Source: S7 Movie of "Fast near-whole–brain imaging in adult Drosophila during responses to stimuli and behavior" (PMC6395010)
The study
The authors use light field microscopy to record calcium or voltage activity at high speed across most of the brain of awake, head-fixed adult flies, and relate it to stimuli and behaviour.

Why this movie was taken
It is one of a set of recordings of spontaneous behaviour (no stimuli given) in flies with the probe in different neuron types. Here the calcium indicator GCaMP6f (brighter when calcium rises) is in dopamine and serotonin neurons only (TH-Gal4 and DDC-Gal4). Left: camera view from the front of the fly, its legs on a ball, so that it can rest, walk or groom. Right: the simultaneous brain signal, a maximum projection of the reconstructed volume. According to the methods, data were corrected for movement and slow background was subtracted, so the image mainly shows changes; movement can leave artefacts. The viewing axis is 60 degrees from the anterior-posterior axis. Frame interval and scale are not stated for this movie.

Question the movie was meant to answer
How does activity in dopamine and serotonin neurons, and its distribution over the brain, relate to what the fly is doing?

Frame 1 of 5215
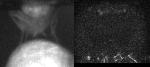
The system is a head-fixed but behaving fly whose dopamine and serotonin neurons carry GCaMP6f, so a brighter signal means calcium has risen, usually because those neurons are firing or receiving strong input. These neurons are few, a few hundred in the central brain, but each can send broad arbors into areas such as the mushroom bodies, the central complex and the surrounding neuropil. A handful of cells can therefore shift the state of large circuits by volume-like release onto receptors coupled to G proteins. In other work, dopamine neurons of the mushroom body track walking and rest as well as reward and punishment. TH-Gal4 covers most dopamine clusters but few of the PAM neurons, which DDC-Gal4 adds along with serotonin cells. With no stimulus given, the experiment asks whether activity rises with self-initiated walking or grooming, and whether it does so brain-wide or in select regions.

At this moment the fly has legs extended down to the ball, in a posture that fits standing, though one frame cannot separate rest from a step. Most of the brain shows no calcium above background, with only faint patches near the upper margin of the brain image. The sharp streaks at the lower edge are probably movement or reconstruction artefact rather than neurons.

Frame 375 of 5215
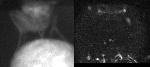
The dopamine and serotonin neurons go through two short, brain-wide rises in calcium, each while the fly moves, then return to sparse, local activity as it stands. In both (about frames 46–73 and 136–172) the fly shifts its legs and the ball turns. GCaMP6f then rises on both sides of the midline, in paired patches near the upper brain margin, across the central brain and in lateral bands. This symmetry and recurrence favour real recruitment of many neurons, perhaps by a shared motor or arousal input, although movement may add to it.

Between the two bouts, with legs and ball nearly still, the central brain is darker than at the start, while one upper spot flares strongly and its counterpart only weakly. After each bout the broad signal falls within a few tens of frames, so the drive ends soon after the movement. A later small adjustment of legs and ball brings at most a faint rise, so the response may scale with the size of the movement.

In the final stance the brain stays mostly dark, with a few upper spots coming and going, joined at the end by a lateral and two lower ones. Small groups of these neurons, or their arbors, therefore probably remain active at rest; their identity cannot be read from this projection.

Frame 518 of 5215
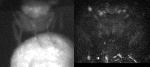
The dopamine and serotonin neurons go through a third brain-wide rise in calcium, the strongest so far, fall quiet, then begin a weaker one. The first comes as the fly leaves its stance and the ball turns under its shifting legs, which fits walking. GCaMP6f brightens strongly in a compact pair of patches beside the midline near the upper margin, and across the central brain and in curved lateral bands. The pair then fades while the broad signal persists, so different groups of neurons or arbors follow different time courses, which uniform movement artefact would not readily explain.

The brain then darkens, with the legs in a braced posture and only upper spots returning. As leg posture and ball position change again, a wider paired upper row flares, with central and lateral activity reaching only part of its earlier strength. Recurrence with movement strengthens the idea of a shared motor or arousal drive, with size varying between bouts. The upper patches could be mushroom body compartments, but that is a guess.

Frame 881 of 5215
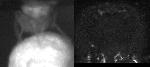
The dopamine and serotonin neurons lose their brain-wide calcium signal as the fly settles into a stance, but a restricted subset keeps firing in separate events. The weak broad rise is gone once one foreleg is held out to the side, and legs and ball then stay almost still. In this stance the upper row flares repeatedly, usually most strongly on one outer side, with a weaker partner across the midline and, at times, a new lateral patch. The central brain stays dark each time, so these neurons do not need the drive that accompanies movement.

A small, deeper spot near the midline brightens with the strong one-sided flares and dims between them, in at least four events. At the strongest, a faint thin process runs between the spot and the outer upper group on the same side. This suggests that the spot, perhaps a cell body, and the upper arbor belong to the same neuron or neurons. The upper group may follow internal state or fluctuate spontaneously at rest, as some mushroom body dopamine neurons do in other work; small unseen movements remain possible. By the end, only faint upper activity and a different lower lateral spot remain.

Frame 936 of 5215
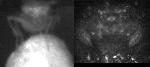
The dopamine and serotonin neurons return to brain-wide activity as the fly becomes active again, and the upper group now separates from the rest. As legs reposition and the ball shifts, probably in walking, the upper row brightens strongly on both sides while central and lateral signal is still modest. The central brain and paired lateral bands then strengthen and persist while the row weakens and flares again.

With the legs spread wide but the ball still shifting, the broad signal drops to about half of its rise, while one outer upper group flares with the far lateral and deep spots of its side. The broad signal then returns with the upper row weak, and a compact pair beside the midline, just below that row, stands out. This reversal argues against movement artefact alone and for at least two partly independent inputs: one widespread and tied to activity, the other driving upper neurons both in motion and at rest. The pair below the row was also lit in earlier strong rises, so it may belong to neurons recruited only by the broad drive.

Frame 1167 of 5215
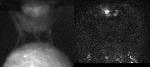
The dopamine and serotonin neurons drop their brain-wide activity; the upper group later becomes strongly active almost alone, and a short bout then brings the broad signal back. At first the fly stands almost motionless and GCaMP6f shows only a faint upper row. Camera brightness, posture and the fixed background of the brain image then change in a single step near frame 1043. Two recordings are therefore probably joined here, so the new posture and lower ball need not be movements of the fly.

Just after this join, paired lateral patches flash briefly and the upper row surges on both sides to about three times its former brightness, with hardly any movement of legs or ball. This could be a response to the start of imaging, for example to the excitation light, so it should not be counted as spontaneous activity. The row stays strong for tens of frames, with emphasis shifting between outer spots and the midline pair.

From about frame 1144 the legs shift and the ball turns, probably in walking, and signal rises across the central brain and in the lateral bands. This broad rise is gone again by the end, when the legs stand closer together and one side of the midline pair is brightest. It therefore fits the earlier link between brain-wide activity and movement.

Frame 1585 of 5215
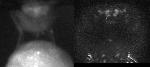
The upper dopamine and serotonin neurons change from alternating, one-sided flares to a steadier activity shared by both sides, while the rest of the brain stays quiet. The dominant flare ends, and GCaMP6f then marks a nearly symmetric set: a pair beside the midline and an outer spot on each side. These merge into a paired row of moderate brightness that persists with little change, its midline patches usually strongest. A more lateral spot flares late on one side only.

The fly mostly stands, with the ball rising slightly and shifting a little late in the interval. The central brain stays dark, so small adjustments do not recruit the broad, activity-linked response. The sustained symmetry fits a tonic input common to both sides, perhaps a resting or arousal state, added to the separate fluctuations seen earlier. A small lasting brain shift relative to the subtracted background could also leave a fixed paired pattern, so this evidence for tonic firing is weaker than that from the discrete flares.

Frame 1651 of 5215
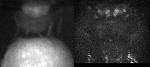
The dopamine and serotonin neurons re-enter the brain-wide active state as the fly leaves its long stance, but the broad signal is brief. The upper row flares first, more strongly on one side, while the legs still look braced and lateral signal is only faint. As the legs shift and the ball turns, probably in walking, the midline pair becomes brightest and GCaMP6f rises across the central brain, in paired lateral bands and in a small spot on each side.

The broad signal then declines although leg posture and ball keep changing, so it may follow the onset or vigour of a bout more than movement itself. Meanwhile the peak in the upper row moves from the midline pair to the outer spots on both sides, before all return to moderate levels. A uniform shift of the brain would not easily do this; medial and outer groups probably receive partly separate bilateral inputs. The upper row has led the broad rise before, which could reflect preparation or arousal, though unseen movement may precede it.

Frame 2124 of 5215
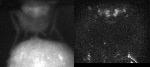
The dopamine and serotonin neurons return to a restricted resting pattern as the fly stops and holds a stance. Once the legs are spread on a lower ball, the central and lateral GCaMP6f signal is gone. It stays absent while legs and ball hardly move, which again ties the broad activity to active behaviour.

The upper row instead stays moderately bright on both sides, strongest beside the midline, much as before the bout. Its return to the same layout in a new posture favours a sustained shared input, although a fixed residue from background subtraction is still possible.

Several times in the stance, a far lateral upper spot flares on one side, usually with the outer part of the row on that side, then fades. The small deep spot near the midline brightens at the same times and then dims. It therefore goes with this lateral group rather than with the upper row as a whole, as expected if they are parts of the same neurons. No visible movement accompanies the flares, so they probably reflect spontaneous or internally driven activity.

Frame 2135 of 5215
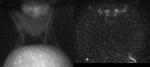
The dopamine and serotonin neurons remain in the restricted resting pattern, and nothing here can be read as a behavioural transition. The fly's legs seem to jump from widely spread to drawn inward on a lower ball, but the fixed bright structures along the lower brain margin change in the same step and stay changed. This probably marks a join between two recordings, so the fly need not have pushed down or begun a step.

On both sides of the join, the central brain and lateral bands are near background and the upper row has the same paired layout. The same neurons or arbors are therefore active at rest in both recordings. The dimmer row and the loss of the small deep spot cannot be taken as a drop in firing, because time has probably passed and the background level may have been set anew.

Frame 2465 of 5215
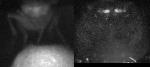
The upper dopamine and serotonin neurons surge together, fall quiet and fire one side at a time, then rise again as the fly becomes active. At the outset, just after the join, paired lateral patches flash briefly and the upper row brightens on both sides, as after the previous join. The surge then fills the row and adds outer paired spots. It may be a response to the start of imaging rather than spontaneous activity. Near its end a leg shifts and the ball moves slightly, and GCaMP6f rises weakly and briefly across the central brain, so even a small movement may recruit some of the broad drive.

As the fly settles into a wider stance, the row almost vanishes. A strong outer flare on one side and flares of outer and far lateral spots on the other follow, before the midline pair returns at moderate brightness. This collapse could be a real quiet period, but background subtraction after a large surge may deepen it. The small deep spot brightens with the flare on its own side and not with those on the other, so it probably belongs with upper neurons of its own side.

Finally the fly swings one foreleg outward and the ball shifts. The midline pair brightens over a faint, diffuse rise, possibly an early broad response, although the pair's flattened shape suggests brain movement contributes.

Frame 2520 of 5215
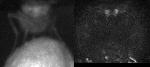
The dopamine and serotonin neurons complete another brain-wide rise and fall as the fly goes through a short active bout and settles into a stance. The faint rise in the last note was therefore probably the start of this response. As the legs reach across the ball and the ball changes position, probably in walking, GCaMP6f spreads from the midline pair along the upper row, which peaks on both sides. The central brain brightens too, while the paired lateral bands look strongest slightly later, as the row declines. The upper group again leads, which fits partly separate inputs.

A far lateral upper spot flares on one side as the rest is fading, so it follows its own time course. Once one foreleg is held out and the legs nearly stop, the broad signal disappears and only a dim midline pair remains.

A small lower spot near the midline appears at the row's peak but outlasts it. It may have separate activity or slower calcium clearance, as in a cell body, so its link to the upper neurons stays uncertain.

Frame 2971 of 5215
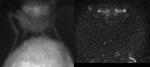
The upper dopamine and serotonin neurons become active again while the fly stays in its stance, and the rest of the brain remains mostly quiet. One foreleg is still held out and the legs and ball hardly change. Over this time, GCaMP6f signal spreads from the midline pair to the outer spots on both sides, is strong across the row midway, and remains moderate. By the end the outer spots are brightest, which again fits partly separate inputs to medial and outer groups.

The far lateral upper spots flare in turn, first on one side and later on the other, as the shared row persists. These lateral neurons therefore probably fluctuate independently on each side.

The lower midline spot left after the bout fades early, as expected for slow calcium clearance. A lower lateral spot stays lit through both lateral flares and is gone at the end, so it does not follow them. The small deep spot near the midline flickers, brightening with the outer upper group of its own side and dimming between, as in earlier stances. That is what a cell body, or another part, of the same neurons would do, and it argues against tonic activity or a fixed residue.

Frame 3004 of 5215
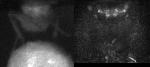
The dopamine and serotonin neurons go through another brain-wide rise and fall as the fly leaves its stance, probably for a short walking bout. Within a few frames the legs reposition and the ball drops and turns, and GCaMP6f rises across the central brain and in the paired lateral bands. This fast onset with movement again favours a motor or arousal drive. The upper row was already active at rest, so its brightening here cannot be read as a separate lead.

As the broad signal persists, activity concentrates in the midline pair on both sides, then spreads back to the outer spots, again suggesting partly separate inputs.

By the end one leg is lifted off the ball, which has nearly stopped, and the broad signal has faded. Spots just below the row brighten beside the midline. The far lateral upper spots now appear on both sides together, twice, so they are not always independent as I suggested. Brain movement may contribute, since the row's shape changes at both times.

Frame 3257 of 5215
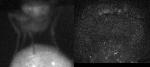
The upper dopamine and serotonin neurons stay active while the fly stands, go through a strong sequence of activity, then fall nearly quiet as it moves slightly. The lifted leg returns toward the ball and the row holds a moderate paired pattern, with outer group, far lateral spot and deep midline spot flaring together on one side. Near frame 3165 the fixed structures along the lower brain margin vanish in one step while posture hardly changes, so another join between recordings is likely.

The strong sequence begins at this join, as after the two before. The outer group and far lateral spot flare again, then the midline pair becomes very bright on both sides, with the far lateral spots lit on both sides. The central brain stays dark, so this medial surge needs no broad drive. It may be a response to the start of imaging rather than spontaneous activity. The deep spot flares with the one-sided events and is almost gone when the midline pair peaks, so it follows the lateral neurons of its side rather than the row.

At the end, the legs reach down and the ball shifts. GCaMP6f rises diffusely across the central brain, by less than half as much as in a strong walking bout, and the row collapses. A small movement may thus recruit a small broad response, although brain displacement could add to it.

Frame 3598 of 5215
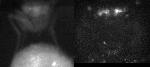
The upper dopamine and serotonin neurons recover from near silence and fire in shifting combinations, while the faint diffuse rise fades. GCaMP6f first marks outer spots, on both sides or on one side alone, then a dimmer, more even row. The first outer side next flares very strongly, before activity shifts to the midline pair, which becomes brightest on both sides. Medial and outer groups again alternate, as expected from partly separate inputs. The slow recovery of the row after the surge may partly come from background subtraction.

Meanwhile the fly makes only small leg movements, then stands almost still. In the last few frames a leg is drawn up across the body and the ball begins to shift, just as the midline pair surges and the central brain starts to brighten. This is therefore probably the start of the next active bout rather than a separate foreleg movement or grooming, and the pair seems to rise at its very beginning.

The small deep spot near the midline brightens and dims with the outer group on its own side, and stays lit with it as the midline pair peaks. This repeated match suggests parts of the same neurons, or a shared input.

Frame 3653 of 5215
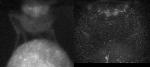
The dopamine and serotonin neurons complete another brain-wide rise and fall as the fly goes through a short active bout, probably walking. The leg drawn up at the start comes down, and GCaMP6f rises across the central brain and in paired lateral bands. The broad signal persists while the legs swing and reach over a turning ball, then fades within a few tens of frames as posture and ball settle. Its onset with the first leg movement and its growth as the ball turns fit a drive tied to walking or its sensory feedback; in other work, walk-related activity in most brain regions starts at or after walk onset (PMC10168698).

The upper row, already active, fills out on both sides. Late in the bout a pair just below it beside the midline brightens, as near the end of an earlier bout, and dimly outlasts the row when that collapses. This pair may follow its own input, though brain movement could contribute.

The deep midline spot fades with the row, while a lower spot nearer the brain's edge builds up during the bout and remains. A similar spot outlasted earlier bouts, which favours a repeatable slow response, perhaps in a cell body.

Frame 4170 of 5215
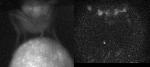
The upper dopamine and serotonin neurons stay active through a long stance, while the brain-wide response remains absent. After small early shifts in leg and ball position, the fly hardly moves and the central brain stays dark. GCaMP6f signal refills the upper row, first mainly in the outer spots on both sides. Flares then recur, often on one outer side, and once across the whole row on both sides together. These changes without visible movement fit internally driven fluctuations added to a shared bilateral input.

The far lateral spot on the one-sided group's side flares with most of the strong events, but is weak in some. The small deep spot near the midline brightens with the lower part of that outer group nearly every time, and a little less tightly with the far lateral spot. A deep cell body feeding both, or neurons sharing one input, would explain this better than a link to either site alone.

The lower spot left after the bout is lost early, consistent with slow calcium clearance, though an edge artefact is possible.

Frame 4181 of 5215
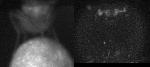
The dopamine and serotonin neurons stay in the restricted resting pattern while the fly holds its stance without clear movement of legs or ball. The central brain and lateral bands remain near background, as expected if the broad drive is engaged only by activity.

The far lateral spot and the brightest outer group on its side dim within the first few frames, and the small deep spot near the midline dims with them. Their joint decline fits the end of one flare in the same neurons, with GCaMP6f signal decaying as calcium is cleared.

At the same time, the upper row becomes more even, and its midline part looks more like a faint ring. The same ring was present during several earlier stances, so it may be a resting arbor pattern that shows once brighter neighbours fade; brain displacement is not needed to explain it.

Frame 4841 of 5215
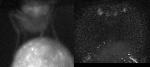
The dopamine and serotonin neurons stay out of the brain-wide state through another long stance, with activity passing between restricted groups. At the start, the fixed structures at the lower brain margin reappear in one step and the legs and ball jump slightly, which marks another probable join. Two very strong flares of the outer group follow, with the far lateral and deep spots of its side, and may again be a response to the start of imaging. Legs and ball then change very little.

In the upper row, GCaMP6f signal flares again and again on that outer side, at times joined by the midline pair, by the opposite outer spot or by a continuous band across the midline, and later fades to dim, mainly outer spots. The central brain stays dark, again fitting internally driven fluctuations at rest. The deep spot brightens with the outer group whether or not the far lateral spot is lit. A thin process toward it is again faintly visible in the strongest flare, so these are probably parts of the same neurons.

A lower lateral spot builds up slowly to a high level, joined by one on the opposite side, and both then drop. This happens without a visible bout, so slow clearance after walking cannot explain all such lower signals. A separate bilateral input is possible, although edge streaks beside one spot and a faint structureless haze make artefact a concern.

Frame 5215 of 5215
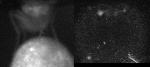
The dopamine and serotonin neurons end the recording in the resting pattern, with activity concentrated in one outer upper group. The fly holds its stance with almost no leg or ball movement, and the central brain stays dark, again fitting a broad drive that is engaged mainly by active behaviour.

GCaMP6f signal flares repeatedly in this outer group, first with the far lateral spot on its side, later often without it. The counterpart across the midline comes and goes, so a one-sided fluctuation probably adds to any shared input. Shortly before the end, the midline pair and the outer spots flare briefly on both sides together, which shows that a shared drive can still reach the row at rest. A thin extension from the outer group toward the midline could be part of an arbor.

The deep midline spot flares with the outer group throughout, with or without the far lateral spot, so the outer group remains its closest match. A lower lateral spot gradually builds up and persists without walking, suggesting a separate slow input or slow calcium handling.

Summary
Dopamine and serotonin neurons are few but branch widely, so they can set the state of large circuits. In this fly their calcium moved between two patterns. The first was a brief, brain-wide, bilateral rise across the central brain and lateral bands. It came with active bouts, probably walking, near frames 46–73, 136–172, 388–433, 487–518, 892–940, 1144–1162, 1594–1660, 2467–2512, 2980–3007 and 3610–3650; weaker rises with small movements came near 2197 and 3241–3259. The second was restricted to an upper group that stayed active while the fly stood, notably during 518–881, 1180–1585, 1675–2125, 2520–2971 and 3660–5215. Its flares were mostly shorter than 18 frames. The movie seems to be five recordings joined near frames 1040, 2130, 3165 and 4182. Each join is followed by strong upper activity, and the first three also by brief lateral patches. This could be a response to the start of imaging, so those surges and the jumps in posture should not be read as spontaneous. A widespread drive tied to activity, added to local inputs that continue at rest, would explain both patterns. Frame interval is not given, so durations are unknown.

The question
The movie answers the question partly. Central-brain signal followed ball movement closely (correlation about 0.8 within each of four recordings; the fly hardly moved in the fifth) and was absent in long stances, while the upper group was active in both. Frames 1594–1660, 2980–3007 and 3610–3650 show the broad rise; frames 1675–2125 and 4841–5215 show restricted activity at rest. Small movements brought only weak broad rises, so the response may be graded. This agrees with other flies, in which dopamine neurons were activated during walking (PMC10168698). Grooming could not be confirmed, so it cannot be compared with walking. One fly, approximate movement measures, mixed dopamine and serotonin labelling and possible movement artefact leave cause, cell identity and transmitter unresolved.

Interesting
1. The upper neurons fluctuate at rest as distinct groups (518–881, 3660–5215). The two sides of the midline pair rise and fall together (correlation about 0.8), and so do the upper outer spots, but the lower part of one outer group flares independently of the other side. Partly separate inputs would explain this. I am confident of the fluctuations, less of their cause. Split-GAL4 lines for single types, with a calcium-insensitive reference fluorophore, would test this.

2. The broad response can decline while the fly still moves, and the upper row tends to rise slightly earlier (892–940, 1594–1660). It may signal bout onset, vigour or arousal. Confidence is moderate for the decline, which parallels weaker ball movement, and low for the lead, which is about nine frames at most. Aligning activity to tracked ball speed and leg onset over many bouts, allowing for GCaMP6f kinetics, would test it.

3. A deep midline spot flares with the outer upper group and far lateral spot of its side (correlations about 0.87 and 0.78 at rest; all 35 clear flares coincide with one or both), and a thin process runs between them (640–694, 4195). They are probably parts of the same neuron or neurons, with the deep spot perhaps a cell body. Confidence is moderate, because a projection can overlay different depths. Single-cell labelling and two-photon imaging of both sites would test this.

